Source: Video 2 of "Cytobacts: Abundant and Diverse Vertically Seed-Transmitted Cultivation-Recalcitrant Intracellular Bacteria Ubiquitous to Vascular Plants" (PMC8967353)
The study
The authors examine fresh, thin tissue sections and tissue homogenates from many field plants by live bright-field microscopy, looking for micro-particles that might be bacteria, and compare this with culture plating and DNA sequencing.

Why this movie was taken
It is one of a set of reference films of pure bacterial cultures, with no plant tissue, made for comparison with particles seen in the plant samples. From the file order and the text this should be Microbacterium esteraromaticum, isolated as an endophyte; the file itself has no descriptive caption, so the species is probable rather than certain. Single bright-field panel, 100x oil-immersion objective (1000x effective). No fluorescent marker; whether any dilute stain was used for this film is not stated, so colours should not be read as a reporter. The printed clock runs from 00:00:00 to 00:00:21, apparently seconds. No scale bar is given.

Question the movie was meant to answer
What size and shape do the cells of this pure culture have under bright field, and how, if at all, do they move?

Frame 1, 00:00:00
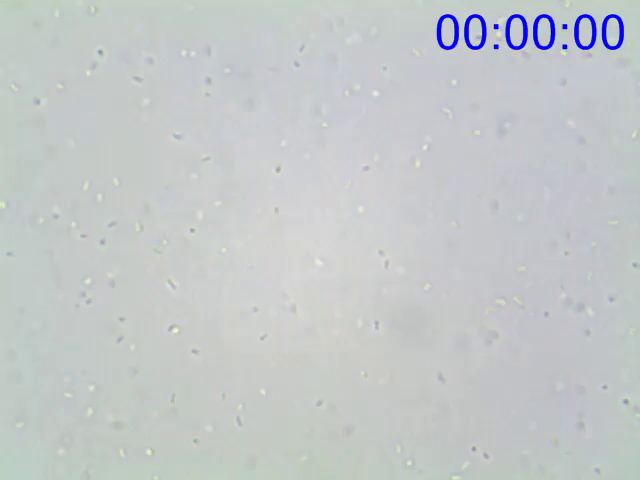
The system is a suspension of single bacteria in thin liquid, probably Microbacterium esteraromaticum, a Gram-positive actinobacterium. Each cell is a complete organism: dense cytoplasm and a nucleoid inside a membrane and a stiff peptidoglycan wall, which holds the rod shape against turgor. Known relatives grow as short, irregular rods, and their daughters can stay joined at an angle after division; flagella occur in some Microbacterium species but not all.

The film asks what cells look like when no plant tissue is present, and whether they swim or are merely jostled by water. At about a micrometre long, a cell should shift and tumble within seconds through Brownian collisions alone, so only sustained, directed runs would argue for flagella.

At the start the population is dispersed, mostly as single short rods, with a few close or end-to-end pairs and an occasional bent form that may be a dividing cell or two touching neighbours. Dot-like profiles are probably rods seen end-on, though truly short cells are possible. Cells appear bright, dark or blurred mainly because they lie at different depths, so this contrast does not separate living from dead. There are no large clumps, so most cells appear free to move, but one frame cannot show whether they do.

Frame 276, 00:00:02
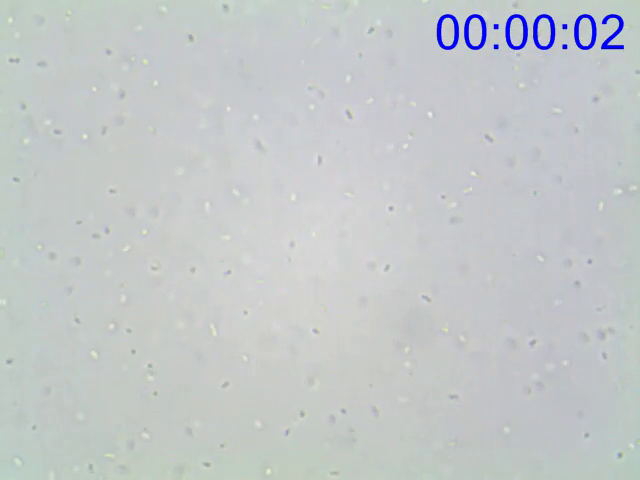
The bacteria are being carried together by slow flow of the liquid, with Brownian jostling added to it. Over about two seconds, neighbouring cells that can be followed travel several body lengths in roughly the same direction, and a loose row beside the bent form travels as a group while its spacing and angles keep changing. Swimmers would be expected to leave such a group on their own headings; none of the followed cells makes a clear independent run, though a brief one among the others could be missed. The flow probably comes from evaporation or settling of the mount.

The cells also tumble. One in the row changes from a bright dot to a dark dot and then to a short dark rod, as expected if a rod turns from end-on to side-on while shifting in depth, which supports the earlier reading of the dots. The bent form shortens and lengthens in profile but seems to stay one unit, so it is probably two daughters still joined after division.

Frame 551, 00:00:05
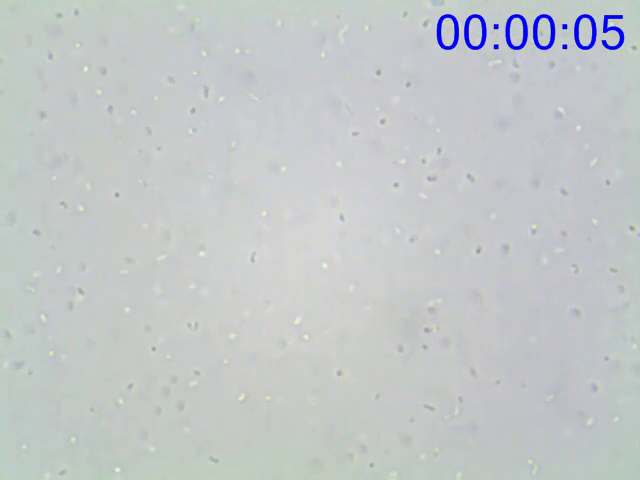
The bacteria are still passive cargo in slow flow, while thermal collisions scatter them within it. Tracked cells advance at a mean of roughly two and a half body lengths per second, six or seven over this interval, and the row's bent form covers about nine on much the same heading. Diffusion alone would probably move a cell of this size only about two body lengths in that time, so most of this travel is shared transport. Bright-profiled cells travel faster on average than dark ones, nearly three body lengths per second against two. If brightness marks depth, the liquid is sheared, moving at different speeds at different depths, which drift of the stage alone would not produce.

The row has also spread, its members now several body lengths further apart. Brownian motion, or shear between depths, can explain that without flagella, and no followed cell makes a sustained run.

The bent form goes from a long kinked profile to a blurred, then compact one. It is probably turning on end and changing depth, without visible separation; this fits joined daughters but does not prove it, because overlap hides the junction.

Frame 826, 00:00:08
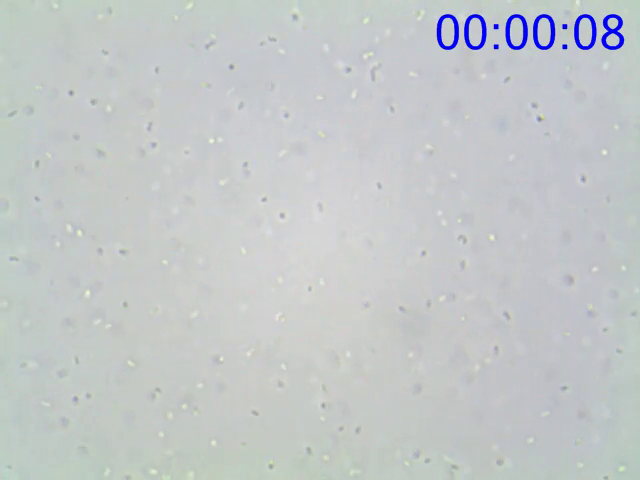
The flow still carries the bacteria, and they turn over within it as rigid rods with no sign of steering themselves. One close pair travels roughly seven or eight body lengths in about three seconds, on much the same oblique heading as other cells that can be followed, close to the average for the field. This extends the case for shared transport by the liquid.

Within the pair, the cells swap bright and dark profiles and change angle repeatedly, then end as two dark, compact profiles with a visible gap. Rotation and small depth changes probably explain this. The partners are more likely separate cells sharing one stream than firmly joined daughters, and the gap need not mean they have just divided: growth and division normally take far longer than seconds.

A few bent forms persist elsewhere, so joined cells remain possible. No followed cell makes a sustained run across the flow, but this does not show that the strain lacks flagella.

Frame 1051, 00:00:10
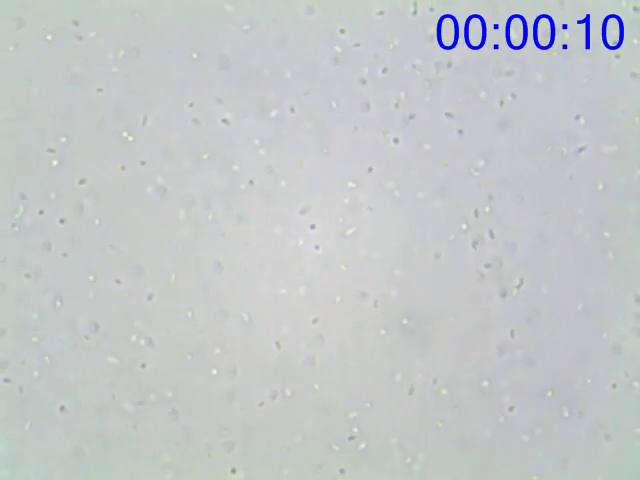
The same slow stream still carries the bacteria, and it brings new cells into view and focus as it moves others on. The earlier close pair and a loose group downstream both move on the same oblique heading, by roughly six to eight body lengths in about two seconds. The pair comes apart on the way: one partner blurs and drops behind until two to three body lengths separate them, so these were separate cells sharing the stream.

The darker partner then opens from a dot into a longer, segmented and slightly hooked rod, probably as it turns side-on. A third cell passes close to it, so joined daughters and overlap both remain possible. A second loose group stays together while its cells switch from bright to dark and change spacing, which fits a shared stream better than adhesion.

One faint cell breaks the pattern. After a second of ordinary drift it covers nearly six body lengths in about 0.9 seconds on a flatter course than its neighbours, about twice their speed and farther than diffusion would usually take it. This is a candidate for a brief swimming run. Being blurred, it could also be a mistaken identity, and a single case does not make the population motile.

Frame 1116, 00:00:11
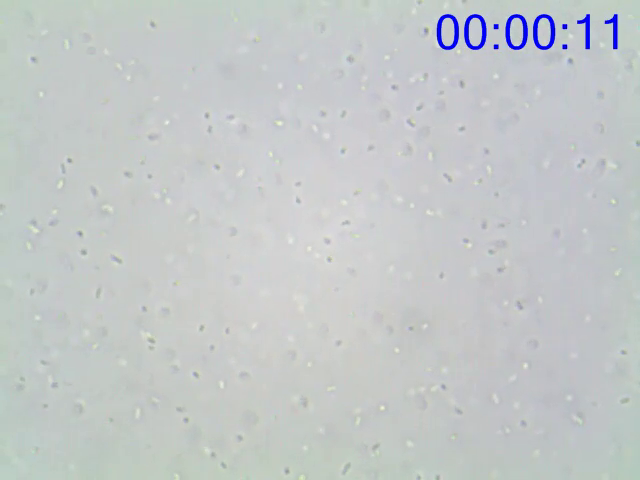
The bacteria are still carried obliquely by the flow, while Brownian motion makes neighbours travel unequal distances within it. In well under a second, a bent form and a nearby single rod move two to three body lengths, while the loose group beyond them shifts only one or two. The average cell advances about two body lengths in this time, and thermal scatter adds or removes about one, so the difference between these few cells does not by itself reveal shear.

Within the slower group, two neighbours come together until their profiles overlap, then one blurs while a darker profile remains beside it. That probably means they pass at slightly different depths, rather than attaching. The hooked form beyond them fades and seems to return as a compact dark profile, as expected if it turns toward end-on; joined daughters remain possible. None of the followed cells makes a sustained independent run.

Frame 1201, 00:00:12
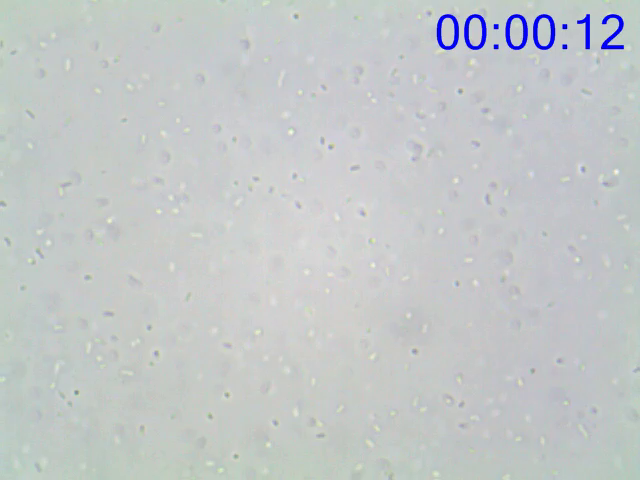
The flow keeps carrying the bacteria, and its speed now differs in the opposite order across the visible depths. Bright-profiled cells average about two body lengths per second and dark ones about two and a half, whereas near the start the bright cells were the faster. Flow between two surfaces is normally fastest in the middle, so the focus has probably crossed the fastest layer and moved toward one surface. About twice as many cells are detectable as at the start, which fits a change of layer.

For single neighbours, Brownian scatter still hides this shear. Some cells move roughly three to four body lengths while a two-lobed form and part of a loose group shift only about one, a spread that diffusion around the shared drift can produce. The faster cells keep the general heading, so nothing here calls for flagella.

One faster cell closes on a slower neighbour from about three body lengths away, until a single hooked, partly blurred profile remains. They probably overlap at different depths, although contact is possible. Separate rods can therefore pass for a bent cell, so hooked forms in single frames are weaker evidence for joined daughters than the earlier notes allowed.

The two-lobed form fades and becomes compact without visible separation, and several slow-group cells blur. Tumbling and vertical drift can explain both.

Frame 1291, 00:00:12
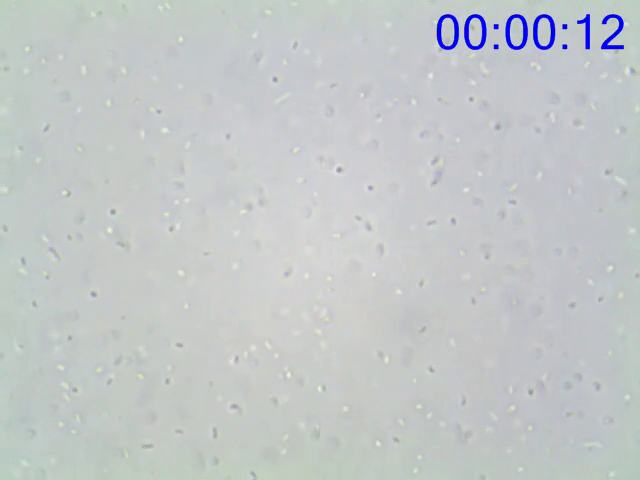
The flow still carries the bacteria at unequal rates, while each rod turns over by itself. In under a second on the clock, a loose cluster moves about three body lengths obliquely and a dark cell upstream only one to two. Another cell moves two to three on a flatter course, so headings differ slightly, but shear plus Brownian scatter can explain this, and none makes a clear independent run.

Two neighbours downstream of the cluster show the tumbling well: one changes from a dot to a short rod and stays so, while its partner switches between dot and rod as their gap narrows.

The hooked profile loosens into a dark cell beside a faint one, which supports the earlier reading of overlap, though their later paths are uncertain. Meanwhile the cluster sharpens from a blurred patch into a segmented row after a small rod comes alongside. Depth change and alignment are more likely than growth at this speed; brief adhesion or joined daughters within it remain possible.

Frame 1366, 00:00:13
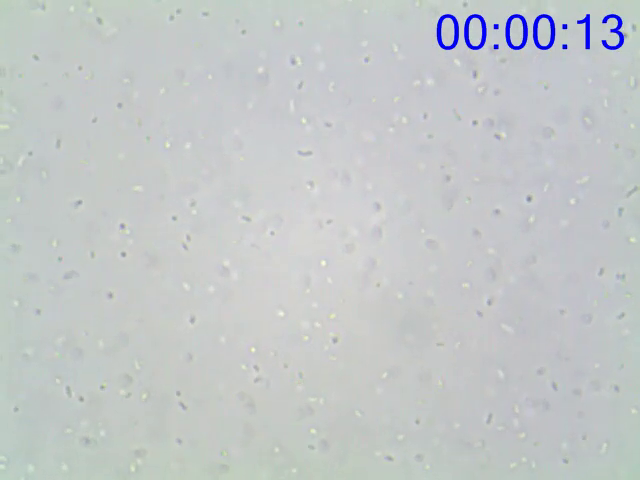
A group that looked joined now comes apart as the stream carries it. The segmented row moves roughly two to three body lengths along the shared oblique heading, and as it goes, one dark cell separates from the rest, which blurs to a faint patch. The row was therefore at least partly a chance alignment of separate cells, weakening the earlier case for adhesion or joined daughters, although the blur may still hide a joined pair. Brownian motion can open such a gap in under a second. Shear may help, since dark-profiled cells now move nearly twice as fast on average as bright ones.

Nearby, a rod lying crosswise moves about two body lengths mainly down the stream, fades, returns and then blurs; its neighbour probably drifts aside, so their gap widens. A longer bright rod moves about one body length or less as it turns. Elsewhere, a long, slightly curved dark cell comes into focus; it may be two daughters before separation, but overlap is possible.

Vertical drift and thermal rotation can explain these changes; no followed cell makes a sustained run.

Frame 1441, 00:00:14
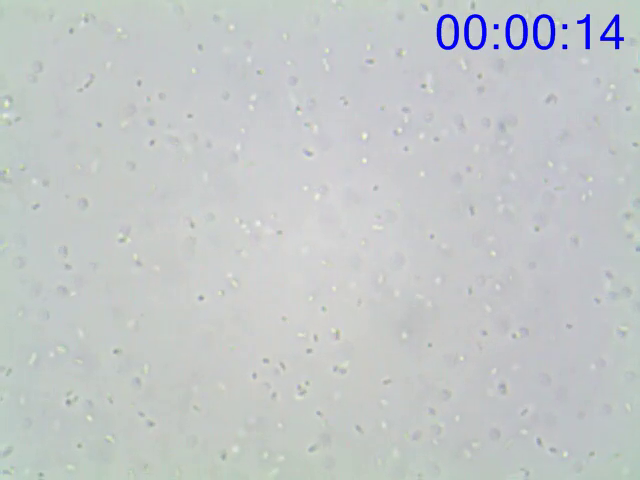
The layer in view is moving more slowly, probably because the focus is nearing a surface that holds the liquid back rather than because the stream has stopped. Cells with bright profiles now average under one body length per second, while dark ones, at a different depth, still make nearly two on the same heading. In under a second the average cell advances about one body length, and thermal jiggling remains as strong as before. A dot-like cell moves two to three down the stream as it turns into a rod and then blurs. With less transport to mask swimming, still no followed cell makes a run, which modestly strengthens the case that these cells are not swimming.

The long curved cell keeps its place while its profile shortens and tilts. It may lie near or touch the glass, but its neighbours are slow too, so adhesion is unproven. One pale rod turns dark and then blurs almost in place, as expected if it drifts through focus.

Another cell opens from a compact spot into a hook and remains a single unit as it turns. That persistence favours a bent cell or joined daughters over brief overlap.

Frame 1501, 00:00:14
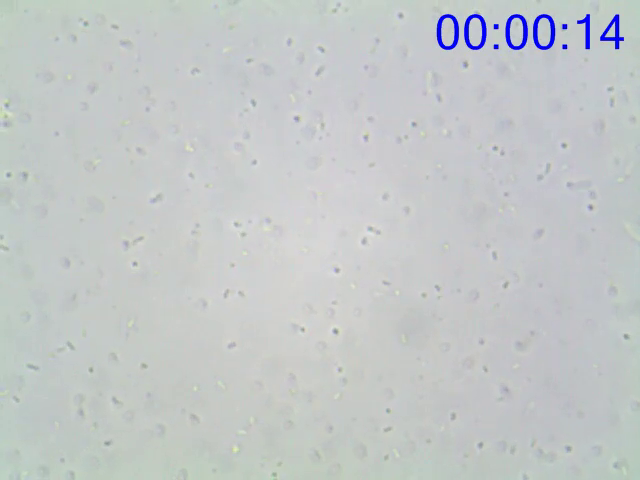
The plane of focus is probably sweeping toward a surface, so the population changes depth relative to it while individual rods keep tumbling. Across the field, nearly all bright profiles vanish or turn dark, and several sharp dark cells blur away, within less than a second. Such a coordinated change points to refocusing or a shared vertical shift rather than many independent turns. Bright-to-dark switching alone is therefore weaker evidence for tumbling than some earlier notes implied.

Remaining bright cells are almost stationary, and some barely jiggle, while dark ones still drift at about a body length per second. That is expected if the bright cells lie on the side nearer the glass, where the liquid is held back.

Rotation is still clear in single cells: one dark rod shortens to a compact dot almost in place, probably as it turns end-on, while a nearby dot opens into a short rod and drifts only about a body length. Nearby, two separate dark rods approach until they lie nearly end to end, one becoming dot-like. They now resemble a chain, but this is an encounter rather than division, and lasting contact is unproven. No followed cell makes a sustained run.

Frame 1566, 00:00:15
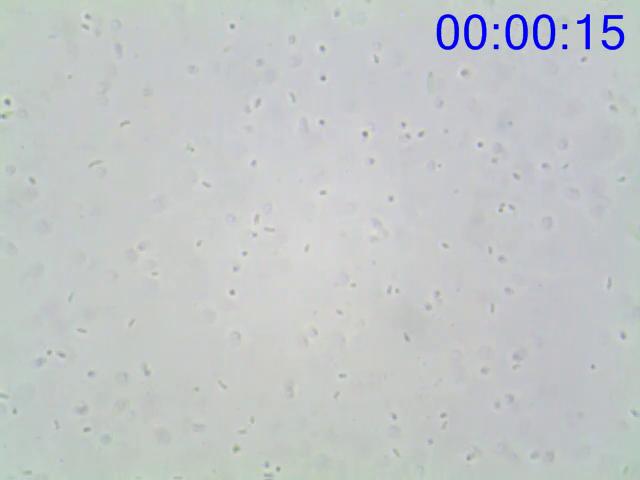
The population keeps shifting in depth relative to the focus, with very little sideways transport. In under a second, the last bright profiles turn dark nearly in place, while cells that were sharp and dark spread into pale rings. That shared order, across the field, makes refocusing more likely than tumbling or flow. The cells now in focus are again mostly single short rods.

Shared drift has fallen to about a third of a body length per second, and thermal jiggling is also weaker, roughly 60% of its earlier strength on average. More than a quarter of the tracked cells hardly move, while many others still diffuse. Both losses are expected beside a solid surface, which holds the liquid still and hinders or binds cells. No followed cell makes a run.

Two bright neighbours come into focus as short dark rods set at an angle, their spacing nearly unchanged. They could be daughters joined after division, but attachment or slow diffusion could also keep separate cells together this briefly. A longer form also holds its place and angle. It is about two to three cells long and somewhat wider than the rods, so it may be residue on the glass rather than an undivided cell.

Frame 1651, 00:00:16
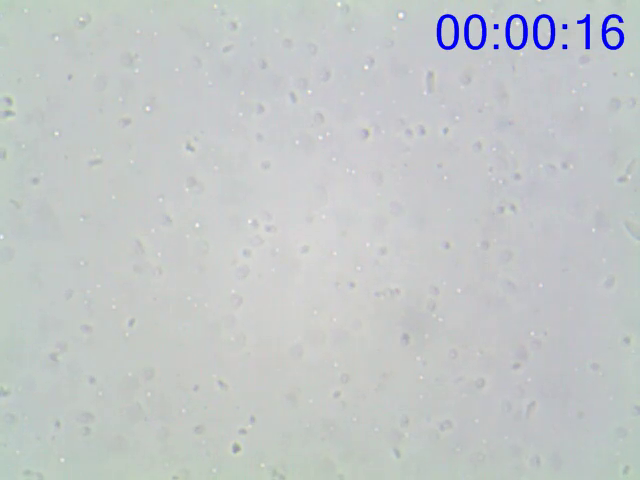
The focal plane has probably reached a layer next to the glass, so the view now includes immobile material as well as bacteria free in the liquid. Over about a second, many sharp rods blur, while bright pinpoints appear across the field and then hold their positions exactly. Free particles that small should jitter more than the bacteria do, so these are probably specks or residue on the glass rather than floating cells; immobilised small cells are not excluded.

The long form darkens and sharpens as the pinpoints appear, keeping its place and angle, which points to attachment. It is wider than the bacteria, and another long body near the field edge is also fixed, so both may be residue rather than cells.

Shared drift is now almost nil, as expected where liquid meets a still surface, and the fixed material shows that the stage is steady. About a third of the tracked dark profiles hardly move, while others still jiggle. The angled pair keeps its spacing even as it blurs, which fits joined daughters or shared attachment. No followed cell makes a run, but cells held near a surface are weak evidence about motility.

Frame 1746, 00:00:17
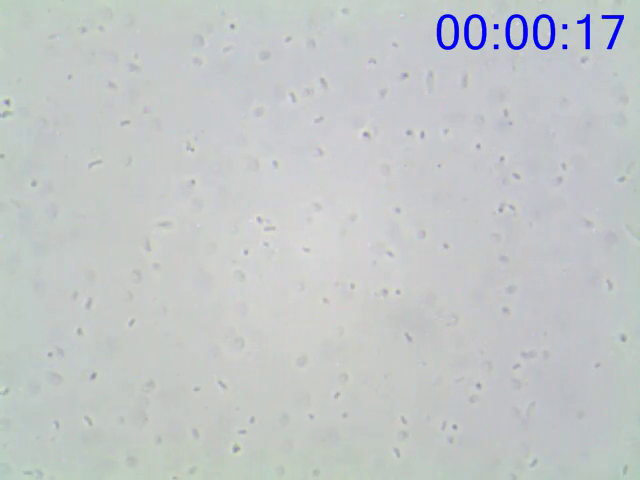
The bacteria now separate into two groups: cells that hold their place, probably on or near the glass, and cells that still wander freely. The pinpoints stay fixed and then vanish together as many blurred profiles sharpen into short dark rods, so the focus has probably moved off the glass residue into the cells just beside it. The slender form fades as the rods sharpen, which fits it lying in the residue layer.

Several single cells and a close, angled pair keep their positions to well within a body length, less than a freely diffusing cell should manage in this time. Weak attachment to the glass is probable. Elsewhere, one cell stays put while its neighbour shifts roughly two body lengths, from beside it to below it. Diffusion can explain that, and it shows the two are not joined.

A beaded, chain-like row resolves into two separate dark dots, so its beads were partly defocus rather than a chain of daughters. No followed cell makes a run.

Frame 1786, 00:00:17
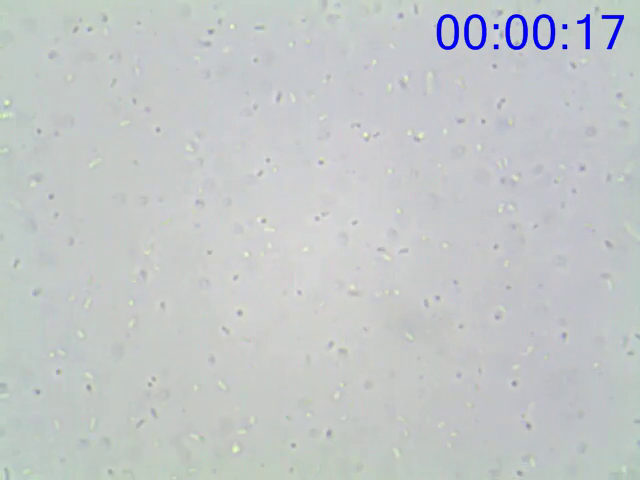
Two layers of the culture are now visible together: cells held in place, probably on or beside the glass, and cells in the liquid just beyond them. Within a second, many dark rods turn bright without changing position or angle, while other dark cells sharpen between them. Bright and dark therefore probably mark depth as the focus moves into the liquid, rather than two cell types or a change in cell state.

The close, angled pair brightens with its place and spacing preserved, as does the long form. That strengthens the case for attachment, but anchoring alone could hold the pair together, so it does not show joined daughters.

In the layer coming into focus, a two-lobed cell tilts while drifting less than about a body length, within Brownian range. Elsewhere, a dark cell lies against two fixed bright ones and mimics a small cluster, probably by overlap across depths. On average the tracked cells again drift slightly along the old heading, by less than half a body length here, as expected just off a surface that holds the liquid still. No followed cell makes a run.

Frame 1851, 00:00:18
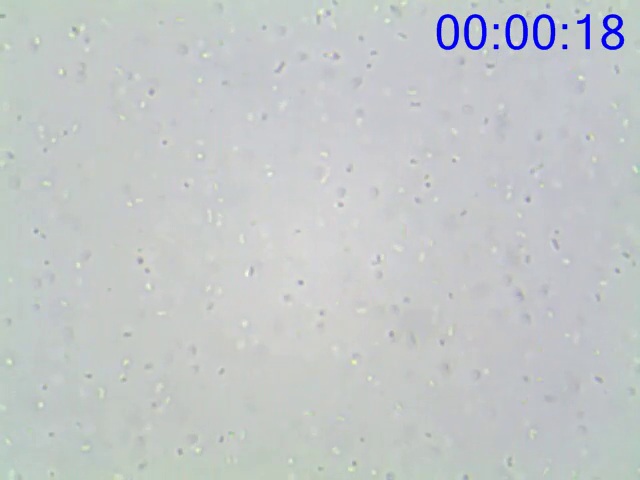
The bacteria now in view belong mostly to a layer of free liquid. In under a second, the cells held near the glass fade and new rods and dots sharpen. The long form keeps its place and angle as it disappears, which again fits attachment and a moving focus rather than a cell swimming away.

In the new layer, thermal rotation is clear. A two-lobed cell swings from oblique to nearly upright while drifting about a body length, its lobes staying close together. Turning as one unit favours joined daughters, though under a second of viewing cannot exclude two neighbours rotating by chance. A hooked form becomes a compact spot nearly in place, probably as it turns or leaves focus.

The population now advances about one body length along the same oblique heading as early in the film. Dark cells, which lie farther from the glass, move faster than bright ones, and thermal jiggling is back to its earlier strength. The stream was therefore probably running all along, and seemed to stop only while the focus lay beside the glass. No followed cell makes a run, and these freer cells are better evidence against active swimming than attached ones.

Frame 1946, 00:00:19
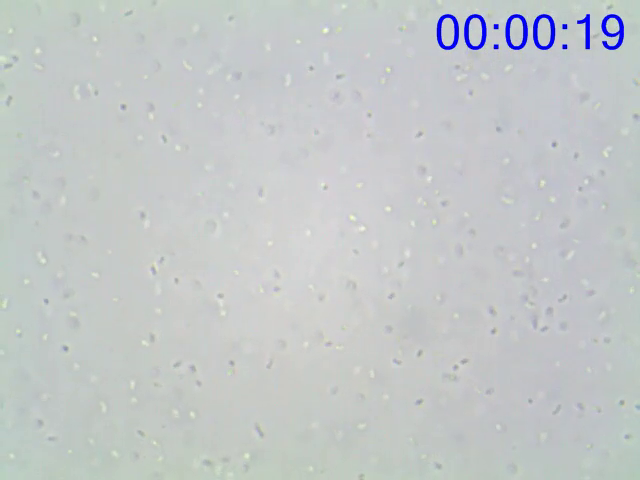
The free layer now streams as fast as it did early in the film, carrying tumbling bacteria along the same oblique course. Over about a second, tracked cells average roughly two body lengths. Two dark neighbours that can be followed move two to three, while several nearby cells move only about one in broadly the same direction. Thermal scatter of about a body length around the shared drift can explain most of that difference. The recovery as the focus leaves the glass fits a steady stream seen at a different depth, rather than a flow that stopped and restarted.

Farther downstream, short dark rods come close enough to look like one cluster, then change spacing and angle as they drift. They are probably separate cells sharing the stream rather than attached daughters. A bright, curved form stays curved for part of a second while drifting, so a bent cell or joined daughters remain possible, as does overlap. No followed cell makes a sustained run of its own.

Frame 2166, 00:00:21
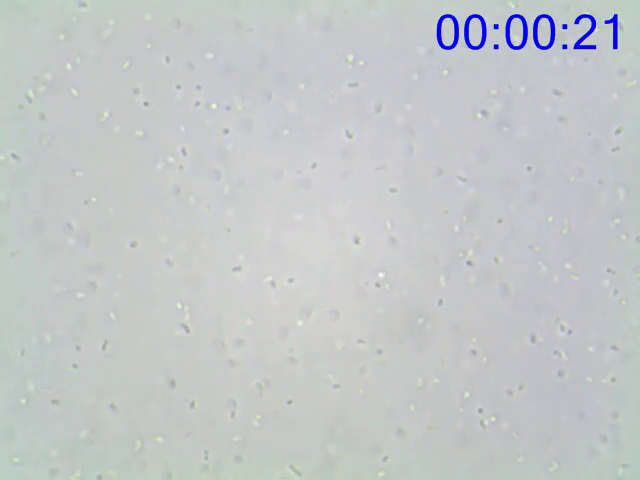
The stream still carries the bacteria as the film ends, at about the speed it had near the start, and Brownian rotation keeps changing their profiles within it. Over about two seconds, two groups far apart in the field each travel roughly five to six body lengths along nearly parallel oblique headings, which is also the average for the field and more than diffusion would usually give. One dark cell that sharpens partway through probably stays within about a body length; a slower layer or Brownian scatter could explain it.

One travelling group shifts from two dark rods to a beaded row, while the other crowds together and then loosens. Such rapid rearrangement fits overlap and shared transport better than growth or firm adhesion. A bright, curved form keeps its shape for about a second as it drifts and turns, so a bent cell or joined daughters remain plausible.

The film thus shows mainly short single rods with no visible division. Around the shared drift, cells spread in proportion to time, as diffusion predicts, so passive motion accounts for the population. One faint cell near ten seconds remains a candidate for a brief run, and twenty-one seconds under one condition cannot show that the strain lacks flagella.

